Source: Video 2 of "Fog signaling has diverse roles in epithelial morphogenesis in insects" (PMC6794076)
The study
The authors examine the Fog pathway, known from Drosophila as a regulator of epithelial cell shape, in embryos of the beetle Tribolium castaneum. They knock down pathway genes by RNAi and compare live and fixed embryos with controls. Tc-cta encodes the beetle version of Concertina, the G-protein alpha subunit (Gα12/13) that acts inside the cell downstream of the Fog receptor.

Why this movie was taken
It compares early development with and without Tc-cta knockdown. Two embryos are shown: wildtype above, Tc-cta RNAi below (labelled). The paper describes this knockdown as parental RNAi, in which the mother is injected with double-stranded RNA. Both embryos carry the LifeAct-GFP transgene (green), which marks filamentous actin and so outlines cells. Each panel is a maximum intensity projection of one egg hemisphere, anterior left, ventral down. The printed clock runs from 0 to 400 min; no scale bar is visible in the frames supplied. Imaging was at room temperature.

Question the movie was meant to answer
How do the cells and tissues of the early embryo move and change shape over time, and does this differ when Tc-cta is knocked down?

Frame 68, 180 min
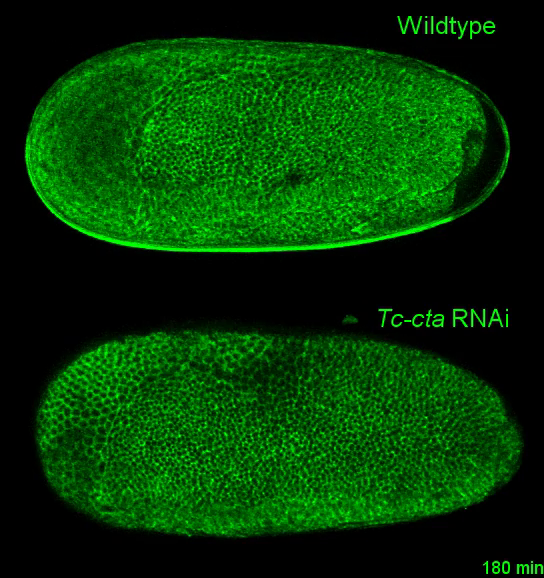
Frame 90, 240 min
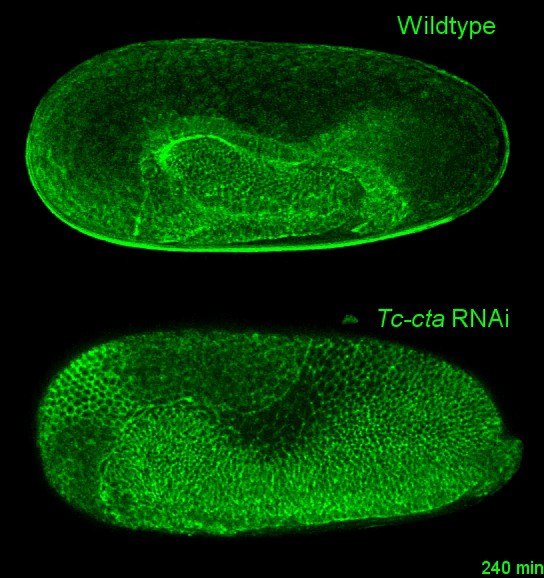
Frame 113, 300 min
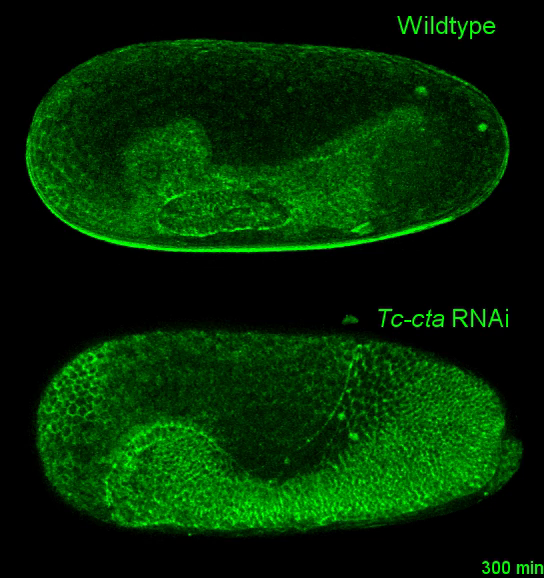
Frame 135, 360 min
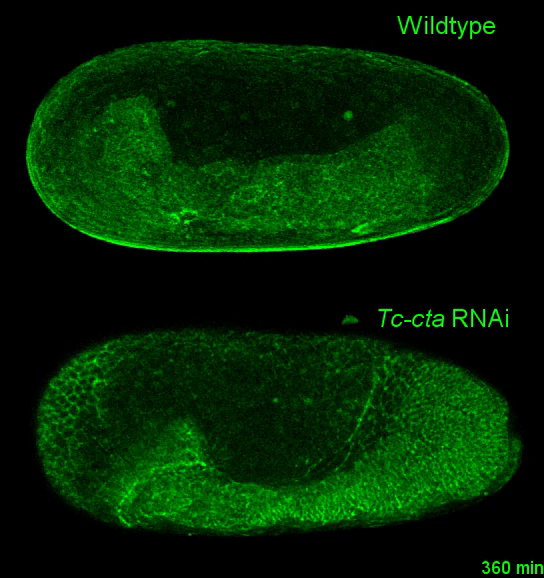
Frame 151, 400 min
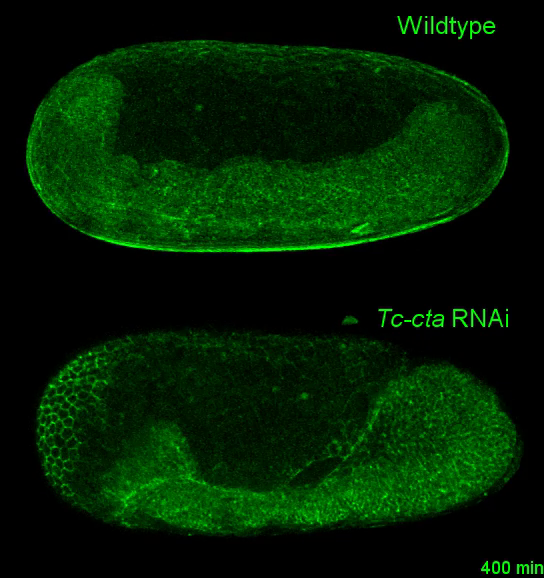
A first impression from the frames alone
Head becomes partly covered by an abrupt rim movement although the posterior never folds. Seen: the actin-rich rim follows the head margin at 300 min, lies across the head lobe by 320 min with blurred covered cells behind it, then advances only slowly to 400 min. The posterior stays exposed throughout. Inference: anterior amniotic folding may need little Concertina and be driven by rim tension. The fast-then-slow course would fit a buckling or snap-through of the margin once serosal tension passes a threshold. Residual Tc-cta is an alternative.

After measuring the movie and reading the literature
Head still folds under when posterior fold fails
In a beetle embryo with the signalling gene Tc-cta knocked down, a membrane fold still covers part of the head although the rear end never folds, as the authors already report; the apparently sudden rim movement is one step between two pictures taken 20 minutes apart and was not seen in the only other Tc-cta embryo that could be measured (0 of 1).

What cannot be tested comes first: Video 2 holds one real image per 20 min, so abruptness within the key step is unknown, and no movie here measures force.

During beetle gastrulation a large rear fold and a small head fold draw amnion and serosa over the embryo. In the Tc-cta knockdown the rear fold is missing and the germ rudiment stays exposed to 400 min. The rim follows the head margin at 280-300 min and lies across the head lobe by 320 min, with blurred tissue beyond it. A fixed Tc-cta embryo with tucked head lobes supports real covering; my contrast measure alone does not settle it. Covering without a rear fold was seen in 3 of 3 scorable live embryos: two Tc-cta and one Tc-fog+Tc-T48. Four others, in Videos 1 and 16, could not be scored.

The abruptness is weak. With hand-placed seeds the rim steps about 6 px, then 31 px at 300-320 min, then 1-8 px. If a second bright line at 300 min is the fold edge, the steps become about 17 and 19 px and the single jump disappears. The wildtype's largest step, 36 px, also comes at fold onset and is followed by 22, 18, 12 and 9 px. In Video 7, the only other Tc-cta embryo measured, the rim advances 0-8 px per interval, and later the head lobe moves forward beneath it.

One result goes against a purely gradual picture. In Video 15 the Tc-fog+Tc-T48 head lobe shifts forward in a single 10-min step, without panel drift. Two other knockdown panels also change strongly then, and similar steps recur later. Pulsatile germband movement, described in PMC6047830, is a likely but unproven cause. It is not a measured rim crossing.

The authors already report that anterior fold formation and head condensation survive knockdown, label it in Fig 2H, show it for three genes, count it for Tc-fog and draw it. Fig 4, Fig 2 supplement 5 and the primer list add no rim timing.

Rim tension is possible but untested; Tc-zen1 embryos without a cable still start folding. Residual Tc-cta is possible, although Tc-fog and Tc-mist knockdowns agree.

Verdict: a real, published phenotype. The snap-like timing rests on one interval in one embryo and is probably coarse sampling plus choice of rim. Imaging the head margin every 1-2 min in several knockdowns would decide.

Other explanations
1) Snap-through or buckling of the margin (about 5%). For: one 31-px step; one fast head-lobe shift in Video 15. Against: timing within the step unresolved; Video 7 gradual; wildtype slows smoothly; Video 14 passes through intermediate fold states, though it is a weak Tc-fog knockdown with a posterior fold.
2) A pulse of the yolk and germband moved the head between images (about 15%, compatible with ordinary folding). For: recurrent large steps in Video 15, pulsatile movements reported after window closure. Against: in Video 2 the lobe outer edge at x = 170 hardly moves (419 to 426 px, 300-320 min).
3) Rim tension drives the head fold (untested). For: the cable is linked to serosal window closure (PMC7645651). Neutral to against: Tc-zen1 RNAi embryos without the cable start contraction and folding, but the window stays open at the head.
4) Residual Tc-cta suffices for the head fold (about 25%, compatible with the main account). For: RNAi is incomplete and I found no transcript measurement in the passages read. Against: Tc-fog and Tc-mist knockdowns look the same; two Tc-cta fragments were made and non-overlapping fragments are said to give no difference. Video 16 embryos are too damaged to decide.
5) Head dimmed, not covered (under 5%). Against: continuous rim, fixed view, Fig 3. Contrast measure indecisive.
6) Lobe moves under a nearly passive rim: fits Video 7, where the lobe edge goes from x about 138 to 102 between 340 and 400 min; does not fit Video 2.

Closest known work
Nearest: PMC6794076 (source; opened in parts, with figures above): same embryo and same conclusion that the anterior fold survives loss of Fog signalling. Left as new: only the rim step sizes, from one embryo at 20-min steps.
PMC7645651 (opened in parts): actomyosin cable and local fluidisation in serosal window closure; Tc-zen1 RNAi lacks the cable, folding starts, window stays open. Differs: not a Fog pathway knockdown.
PMC6047830 (opened in parts): folding of presumptive amnion; pulsatile germband and yolk movements. Differs: no Fog pathway knockdown or rim timing in the passages read.
PMC11274815 (opened in parts): Tc-zen1 RNAi series; 'minor anterior and lateral EE folds' contribute to closure. Differs: serosal identity.

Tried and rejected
Repeated-frame check: 20-min images held 7-8 frames, so the jump cannot be timed. Bleaching and saturation as cause: rejected. Automatic kymograph rim: not clean, seeded tracking used. Alternative rim at 300 min removes the jump. Sharpness as proof of covering: indecisive. Video 7 lobe-edge threshold gave an outlier (85 px), not used. Video 14 sections: planes not useful for the anterior fold. Video 16 knockdowns: blastoderm too damaged. Video 15 checked for drift at the fast head shift: registration shift 0 px in that panel at 370-380 min, so not whole-panel drift.

